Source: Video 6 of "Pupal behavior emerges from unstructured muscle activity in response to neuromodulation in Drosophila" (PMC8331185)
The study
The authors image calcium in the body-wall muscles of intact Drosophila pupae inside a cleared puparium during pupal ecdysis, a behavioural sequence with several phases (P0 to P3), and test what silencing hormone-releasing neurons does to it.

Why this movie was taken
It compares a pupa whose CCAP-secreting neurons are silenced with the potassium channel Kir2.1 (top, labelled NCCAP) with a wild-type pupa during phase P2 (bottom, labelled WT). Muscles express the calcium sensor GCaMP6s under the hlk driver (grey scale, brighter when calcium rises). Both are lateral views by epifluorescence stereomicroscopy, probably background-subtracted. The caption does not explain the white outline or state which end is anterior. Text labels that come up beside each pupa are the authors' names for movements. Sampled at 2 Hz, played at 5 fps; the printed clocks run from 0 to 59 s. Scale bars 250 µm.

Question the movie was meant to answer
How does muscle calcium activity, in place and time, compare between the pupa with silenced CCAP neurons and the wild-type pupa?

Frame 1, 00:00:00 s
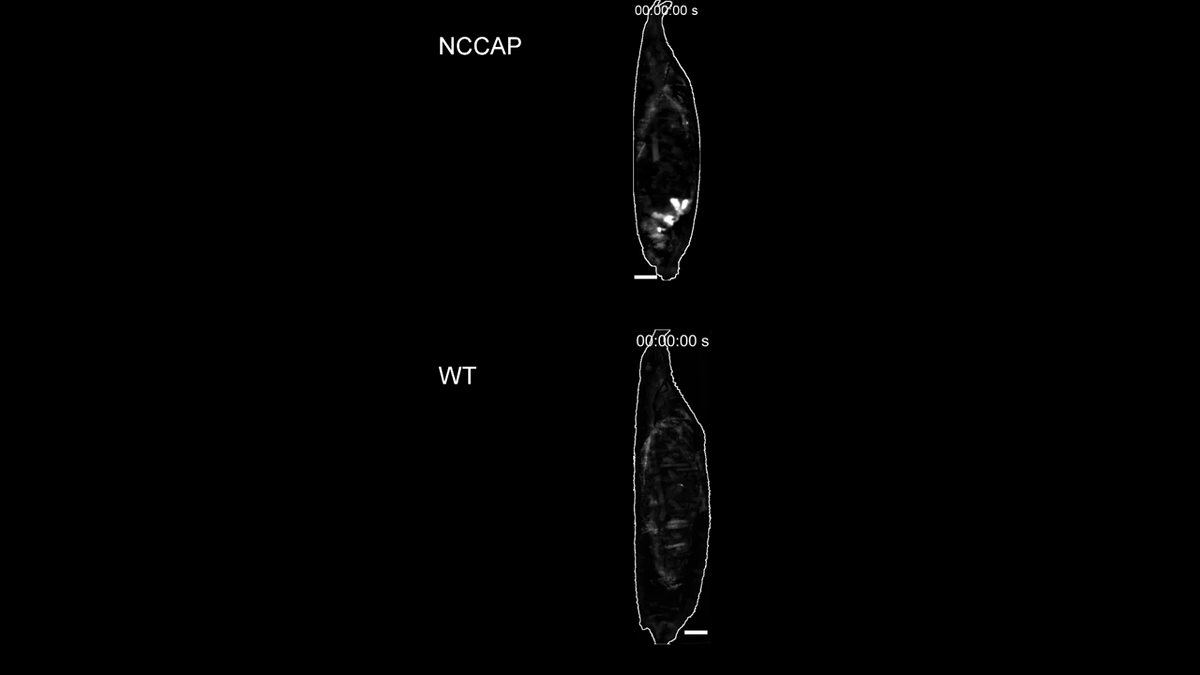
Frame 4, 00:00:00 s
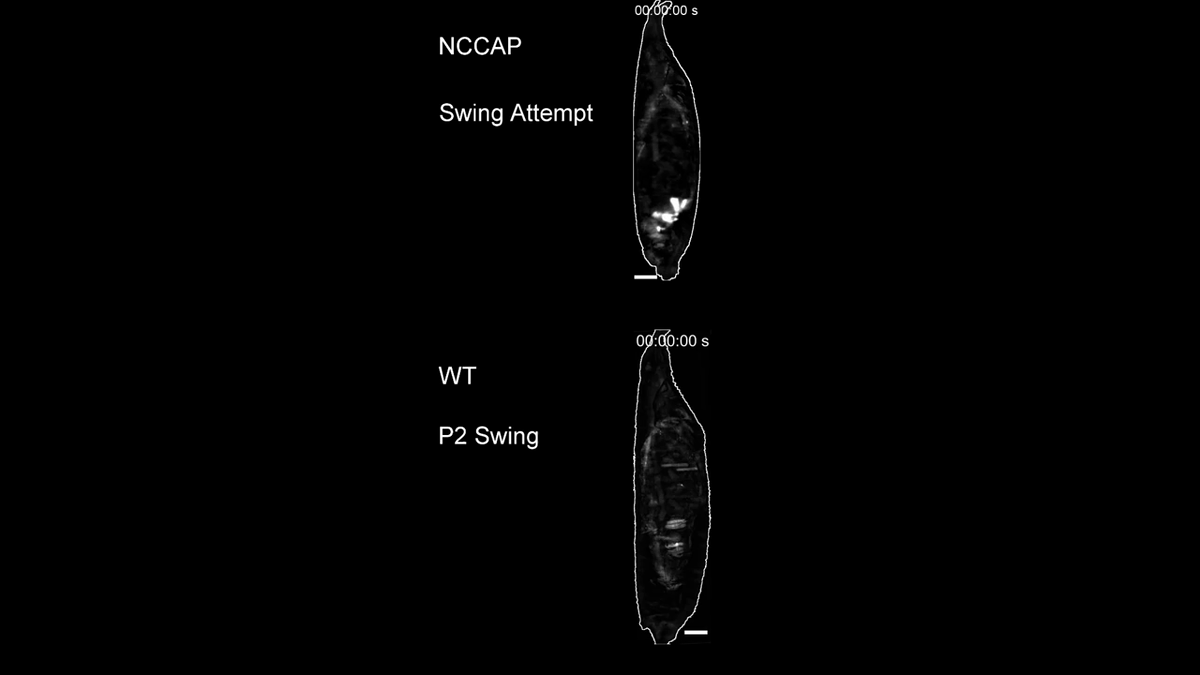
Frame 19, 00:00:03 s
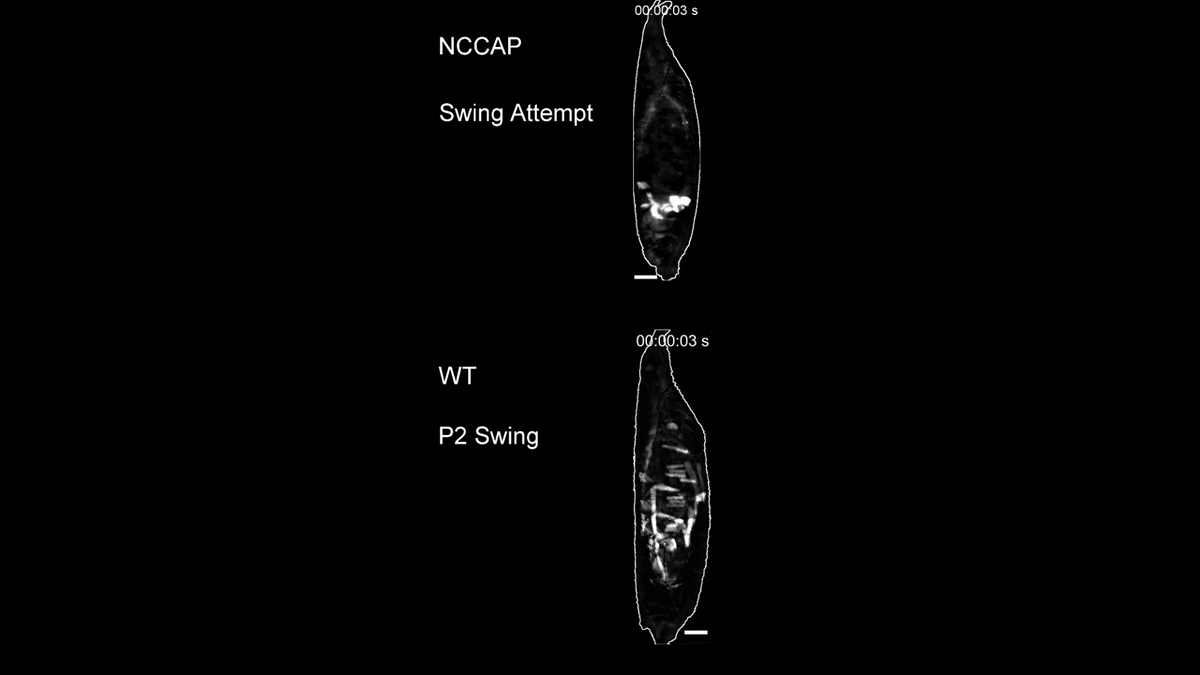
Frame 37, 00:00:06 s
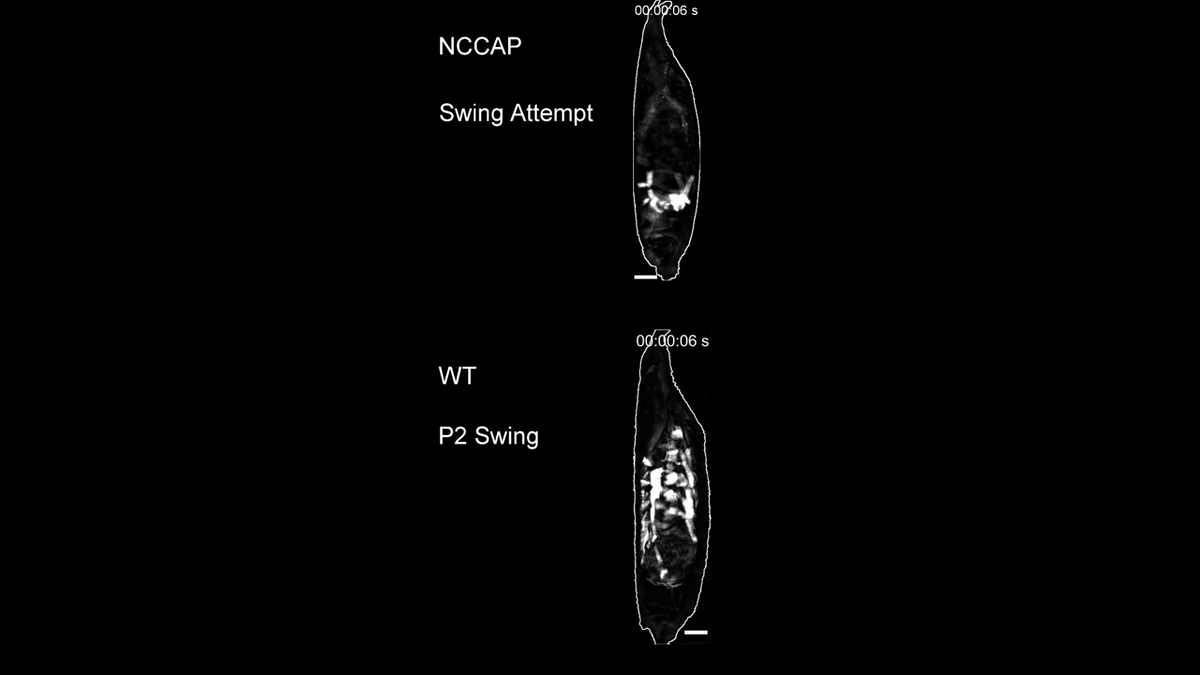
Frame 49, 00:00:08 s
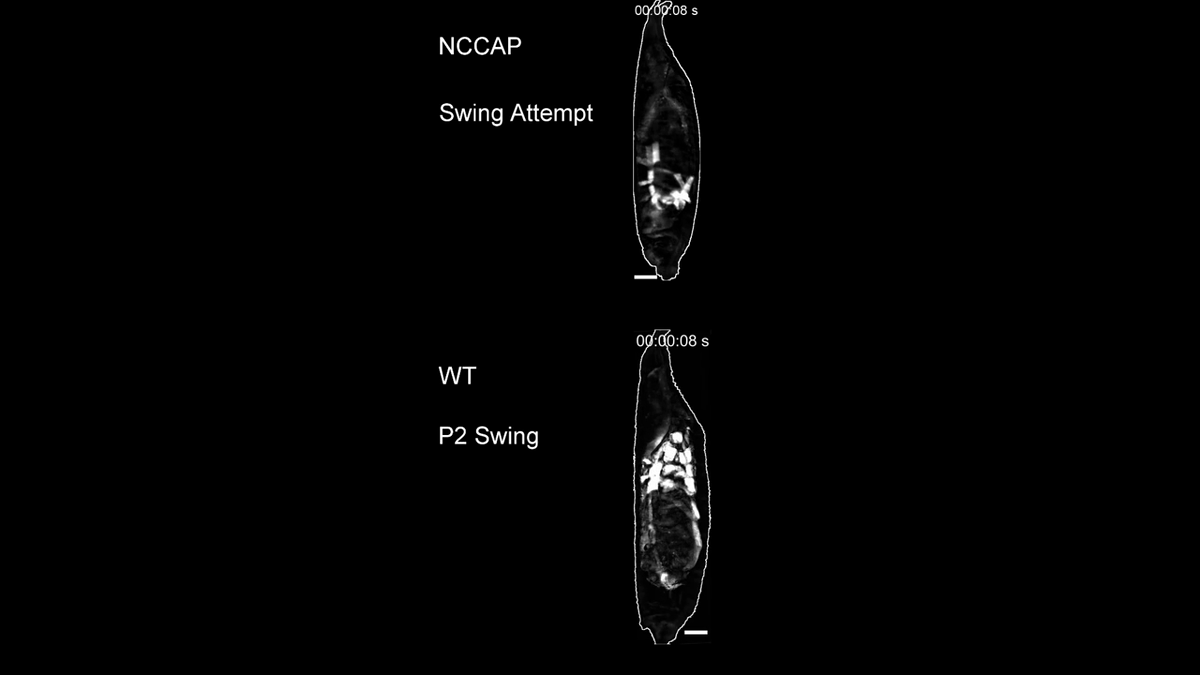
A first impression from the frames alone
Silencing seems to separate two motor modules that the wild-type swing combines. Frames: in the Swing Attempt (0-10 s) the silenced pupa recruits a blunt-end row and then lengthwise fibres at the margins, with no clear weak activation of side-spanning fibres ahead. In its rolling contractions (about 12-19 and 33-43 s) the side-spanning sets fire level after level to the pointed end, but the central lengthwise column never forms. Wild-type swings show both: weak side-spanning activation at many levels first, then a lengthwise front that travels over it. Inference: each part can run without CCAP-neuron output, and what fails is their combination. Early side-spanning activation might gate the lengthwise wave, so a wave without it would stall after one or two segments.

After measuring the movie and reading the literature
Hormone-cell silencing uncouples muscle groups, as already reported
In the one failed "swing" shown for a fly pupa with silenced CCAP hormone neurons, lengthwise muscles light up while the side-spanning muscles ahead stay almost dark; the authors already plot this mismatch, and their own data argue against the idea that those muscles gate the wave.

The tests that would decide cause, namely many silenced pupae, unsubtracted recordings and direct drive of side-spanning motor neurons, cannot be run on these files. What follows rests on one silenced pupa with one attempt, and one wild-type pupa with three swings.

A pupa sheds its old cuticle through lifts and rolling contractions (P1), then side-to-side swings (P2). The first reader saw a silenced pupa run two muscle programmes separately.

Part of this holds. In the one attempt, ventral lengthwise fibres light in A5 from 4 s and A4 from 6.5 s, while side-spanning fibres of A4 and A3 stay within 5% of the signal they later show; A5 reaches 6-17%, perhaps from an oblique fibre. In three of three wild-type swings, side-spanning fibres start earlier than ventral ones at a 10% threshold, by 1-3.5 s. That lead is weak: it shrinks to 0-0.5 s at half-maximum in A5 and A4 and reverses in A3 in two of three.

Part misleads. Rolling contractions without a ventral column are normal P1. Wild-type Video 3 shows side-spanning peaks of 204-242 with anterior ventral fibres at 48 or less, and its Lift drives A5 ventral fibres without side-spanning ones; Figure 7D agrees. One of the silenced pupa's two rolling contractions also contains strong dorsal lengthwise activity. Silencing does not create the separation; the combination normally seen in P2 fails to appear.

The source paper already says so: PME2 is unsynchronised with lengthwise muscles, M22 rises long after M3 and M13 (Fig. 9F), and P1-like movements persist. The wild-type PME2 lead in A4 is plotted for ten animals. Figure 10 offers routes through M21-23 and lengthwise motor neurons. One mismatch remains: A4 dorsal fibres are dark in this movie but rise in Fig. 9F, so segment naming or animal may differ.

The untouched idea is gating. The paper's Bursicon data speak against it: an entire anterior-going wave is described although M22 fires late in the plotted trace. In larvae, too, waves persist when the offset between the pools is removed, at another stage.

I hold the authors' decoupling account at about 0.8, an enlarged Lift at 0.25 (compatible with it), display or clip effects at 0.1 and gating at 0.06. The finding is real in outline, known in print, and of low further interest.

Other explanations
A) Gating: the prelude is required for the wave. FOR: early weak prelude in 3 of 3 wild-type swings (one pupa), absent in A4-A3 in 1 of 1 attempts. AGAINST: with Bursicon neurons silenced the attempt is described as an entire anteriorly directed wave, with M22 firing after M3 and M13 in the one A4 trace plotted; wild-type A3 side-spanning does not lead at half-maximum in any of 3 swings. The needed test, prelude strength against travel distance across many swings, cannot be run. About 0.06.
B) The attempt is an enlarged P1 Lift. FOR: the wild-type Lift lights A6 and A5 ventral fibres without A5 side-spanning (1 of 1 measured); the silenced pupa's last Lift does the same (V5 101, T5 2-3%). AGAINST: A4 ventral and A5 dorsal fibres join only in the attempt; bulk peak after many P1 bouts. About 0.25, compatible with the main account.
C) Subtraction, scaling or clip start hides a prelude. FOR: clipping to zero; mid-event start; A5 not fully silent. AGAINST: same ROIs reach 141-165 later; A4 ventral starts 6.5 s into the clip and wild-type leads are at most 2 s there. No unsubtracted silenced data available. About 0.1.
D) Loss of central drive versus loss of CCAP action on muscle: not separable here.

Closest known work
Nearest: PMC8331185 (source; opened, text passages and figures): same result with named muscles, plots and more animals. Left as new: only the gating idea (argued against) and ROI timings from one attempt.
PMC5720592 (opened, passages): Kir2.1 in ETHRA/CCAP neurons abolishes Phases II and III; no breakdown of a failed swing in the passages read.
PMC4980426 (opened, passages): larval crawling, lengthwise muscles lead transverse ones via an inhibitory delay neuron, and intersegmental waves persist when the offset is removed. Same kind of separable pools; differs in stage and in order, no peptide.
PMC8716061, PMC4581697: search results only, not opened.

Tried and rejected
First view_frames crop missed the pupae; redone with measured coordinates.
Video 5 Swing as a wild-type replicate: rejected, same clip.
RollCon without ventral column as an effect of silencing: rejected, wild-type P1 does it too.
Side-spanning lead as a property of the whole burst: rejected, it holds at 10% but not at 50% and reverses in A3. A fixed base+8 threshold gave false early ventral onsets from decaying tails in swings 2 and 3, so the onset was redone by walking back from the peak with ROI jitter.
A5 side-spanning wholly silent in the attempt: narrowed to 6-17% of RollCon peak, possible oblique fibre.
Low sensitivity as the cause of missing A4-A3 signal: unlikely.
RollCon as a pure side-spanning module: rejected, dorsal fibres fire in 1 of 2.
Gating: rejected as leading account.
Searches found no report of gating; titles and abstracts only.

